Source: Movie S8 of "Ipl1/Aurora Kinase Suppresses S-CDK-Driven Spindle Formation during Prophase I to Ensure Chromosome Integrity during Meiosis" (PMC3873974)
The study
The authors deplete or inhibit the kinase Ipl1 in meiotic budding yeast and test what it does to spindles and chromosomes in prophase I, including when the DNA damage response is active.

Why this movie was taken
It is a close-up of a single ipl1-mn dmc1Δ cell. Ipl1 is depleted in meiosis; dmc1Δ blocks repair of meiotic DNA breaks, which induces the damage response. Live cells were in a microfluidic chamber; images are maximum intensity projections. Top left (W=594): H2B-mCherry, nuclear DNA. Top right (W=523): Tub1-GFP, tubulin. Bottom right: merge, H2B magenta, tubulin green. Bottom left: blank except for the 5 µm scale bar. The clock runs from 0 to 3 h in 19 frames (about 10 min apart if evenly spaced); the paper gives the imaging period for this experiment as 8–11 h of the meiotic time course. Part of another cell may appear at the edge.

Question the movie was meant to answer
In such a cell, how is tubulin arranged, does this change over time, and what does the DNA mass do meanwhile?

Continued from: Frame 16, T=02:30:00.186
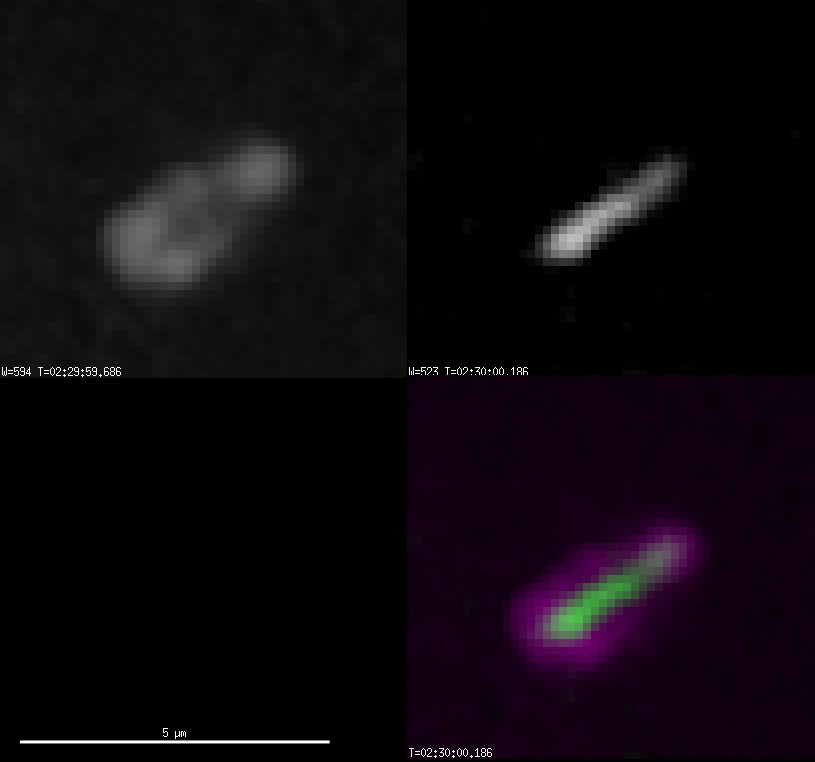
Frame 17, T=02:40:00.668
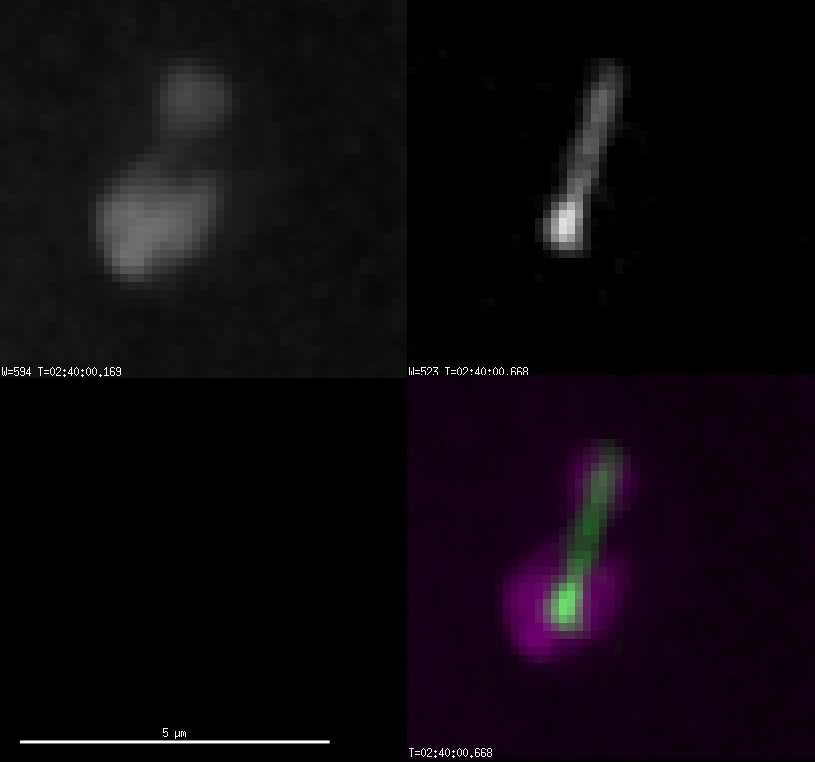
The spindle has pulled its microtubules back toward the DNA-rich pole while staying bipolar. Tubulin that filled the strong half through the middle at 2:30 is now concentrated in a compact focus, leaving a thinner, dimmer but unbroken bar to the weak pole. Some interpolar microtubules have probably depolymerised while short ones regrew or bundled at the strong pole. The bar nevertheless spans about 3.2 µm against 2.9, and the axis swung by roughly 40°, so tilt could account for that gain. As at 0:40, a sparse middle can accompany separated poles.

The chromatin arms have shortened back into the large H2B mass, leaving a notch where the spindle enters, which strengthens the spindle-channel reading. One arm still fades into a weak histone link with the small mass. The masses are about 2.1 µm apart, barely changed, and the unequal split persists. The strong focus lies well inside the projected large mass, so much chromatin is not drawn tightly to that pole. None of this indicates anaphase.

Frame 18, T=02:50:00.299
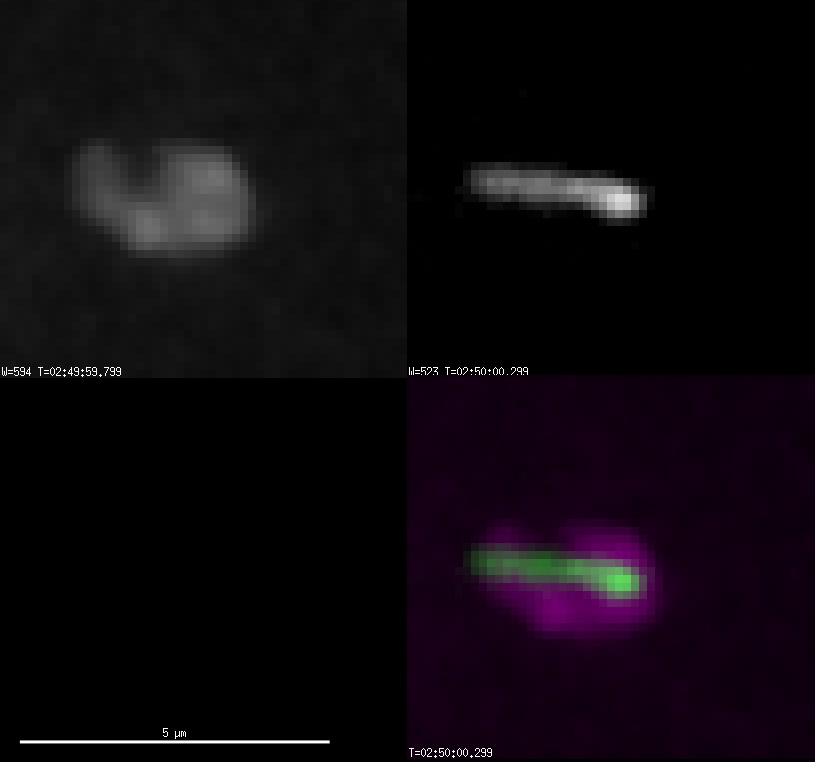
The cell keeps its bipolar spindle, but its DNA has spread back between the poles. A thick chromatin arm now runs continuously from the large H2B mass to the small one, which has lost its compact, rounded outline. This strengthens the case for chromatin still connected within one nucleus. Rotation alone could not easily fill the gap seen at 2:40, since its faint histone link should have stayed faint from another side view.

The arm bows to one side while the spindle runs straight across the histone-poor notch, much as at 2:10. DNA and spindle are thus not tightly aligned, and much of this chromatin is probably slack or unattached. My spindle-channel reading does not explain the whole open notch, so a nucleolus there is possible again.

The DNA-rich pole keeps its tubulin focus, but the bar beside it has filled in, so interpolar microtubules have probably regrown. Length is about 2.9 µm against 3.2, a change tilt could explain as the axis swung nearly 100°; the spindle still shows no anaphase elongation.

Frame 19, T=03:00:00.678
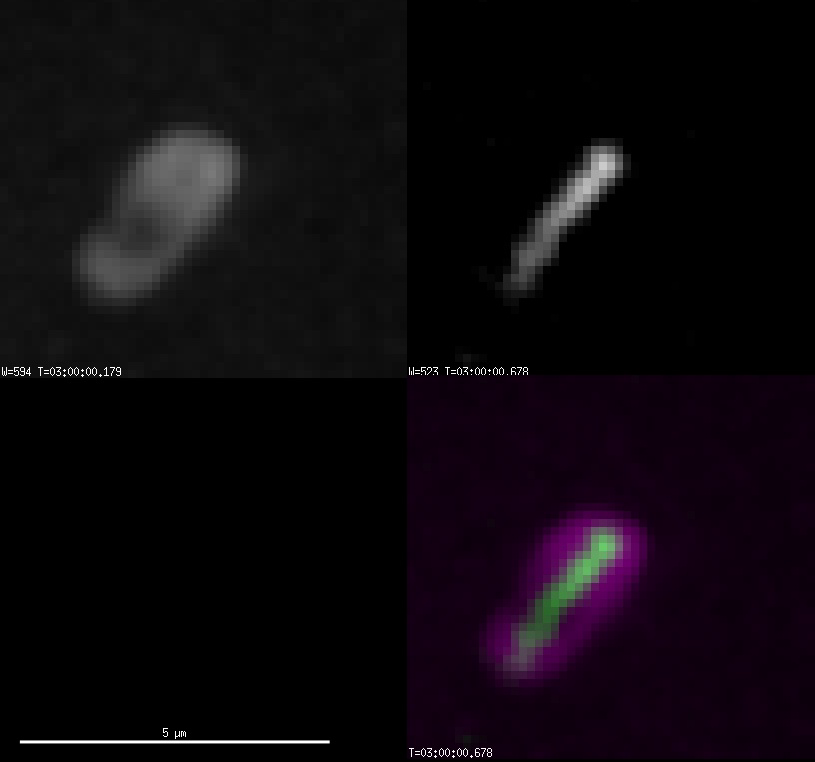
The cell ends the movie with a bipolar spindle of unchanged length, about 3.0 µm against 2.9, and its chromatin still connected between the poles. The axis swung roughly 60°, and the H2B arm now looks broader and straighter, running beside the spindle into a rounder small mass. The histone-poor notch has narrowed to a nearly enclosed pocket, which the spindle crosses. Chromatin may have closed around the microtubules, but a turned nucleus could make the bowed arm look straighter, so my inference of slack chromatin is less secure.

Tubulin has spread from the strong focus along the DNA-rich half and thins toward the weak pole, so microtubules were probably redistributed again rather than the spindle elongated. Over three hours the poles clearly closed up and separated again once, through a compact focus, while other short phases may have been tilt. The DNA was stretched, split unequally and rejoined without lasting segregation. That fits an unstable spindle acting on chromatin that stays connected in one nucleus. One cell cannot assign this to Ipl1 loss; that needs comparison with dmc1Δ cells that keep the kinase.

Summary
In budding yeast, spindle pole bodies sit in the nuclear envelope. Antiparallel microtubules between the poles push them apart, kinetochore microtubules pull on chromosomes, and cohesion resists. This cell, which cannot complete Dmc1-dependent repair, already had a bipolar spindle about 3.5 µm long at 0:00, with most DNA at one end. The spindle appeared short at 0:20 and 0:50 and long at 0:30–0:40 and 1:00. Large axis swings mean that tilt may explain some of these changes, but the relatively thinned midzone at 0:40 suggests real microtubule rearrangement, even though the image dimmed overall. By 1:20–1:30 tubulin had become a compact focus about 1 µm across, and the DNA gathered into one mass. The spindle reopened from 1:40 and grew at each step to about 3–3.6 µm at 2:10, depending on whether its frayed end is counted, dividing the DNA unequally again. From 2:20 to 3:00 it stayed bipolar at about 3 µm, with chromatin refilling the gap. The DNA probably remained connected within one nucleus, and no separation lasted.

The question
Tubulin forms a single, mostly straight bipolar bar, often brighter at one end (0:00, 2:30, 3:00). It changes repeatedly, thinning in the middle (0:40), shifting its brightness between ends (1:10), and passing through a compact focus (1:20–1:30) before rebuilding. The DNA stretches into unequal masses, rejoins by 1:40, separates by 2:10 and is broadly connected at 3:00. The movie answers the descriptive question clearly for this cell, but only partly for mechanism: projection and tilt blur length changes, and poles, kinetochores and the nuclear envelope are unlabelled. It has no control of its own. In the study's companion movies, dmc1Δ cells with Ipl1 mostly keep one compact tubulin focus (about 7–22% of arrays exceed 1.5 µm), whereas ipl1-mn dmc1Δ cells often have bars (about 21–68%). That supports a role for Ipl1 in keeping poles together, but does not show what makes this spindle unstable or prove that this cell is in prophase.

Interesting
1. The spindle reached 3.5–3.8 µm several times in the first hour but went no further, and was nearer 3 µm late. In a companion movie of a single ndt80Δ ipl1-md cell, the bar likewise ranges from about 1.6 to 4.1 µm without lasting DNA division. Crossovers are an unlikely cause of the limit, because dmc1Δ blocks the repair that makes them (PMC6289461). Sister cohesion is more plausible, since early spindles in prophase-arrested cells can reversibly split sister kinetochores (PMC3525924); the nuclear envelope is another candidate. I am moderately confident in the ceiling, less in its cause. Cleaving Rec8 cohesin while tracking labelled poles and envelope in three dimensions would test it.

2. DNA and tubulin were usually asymmetric, but their pairing changed: tubulin was brightest in the small mass at 1:10 and 2:10, and in the large one at 2:20. Attachments may be remade, or microtubule density may switch between poles. The changes are clear, but pole identity is uncertain. Labelling old and new pole bodies differently, with tagged centromeres and faster imaging, would separate these.

3. Late in the movie, chromatin arms curved around a histone-poor space beside or across the spindle (2:10, 2:30, 3:00). It could be nucleolus or a spindle channel; I am unsure which. Nucleolar (Nop1) and nuclear-envelope markers would distinguish them.

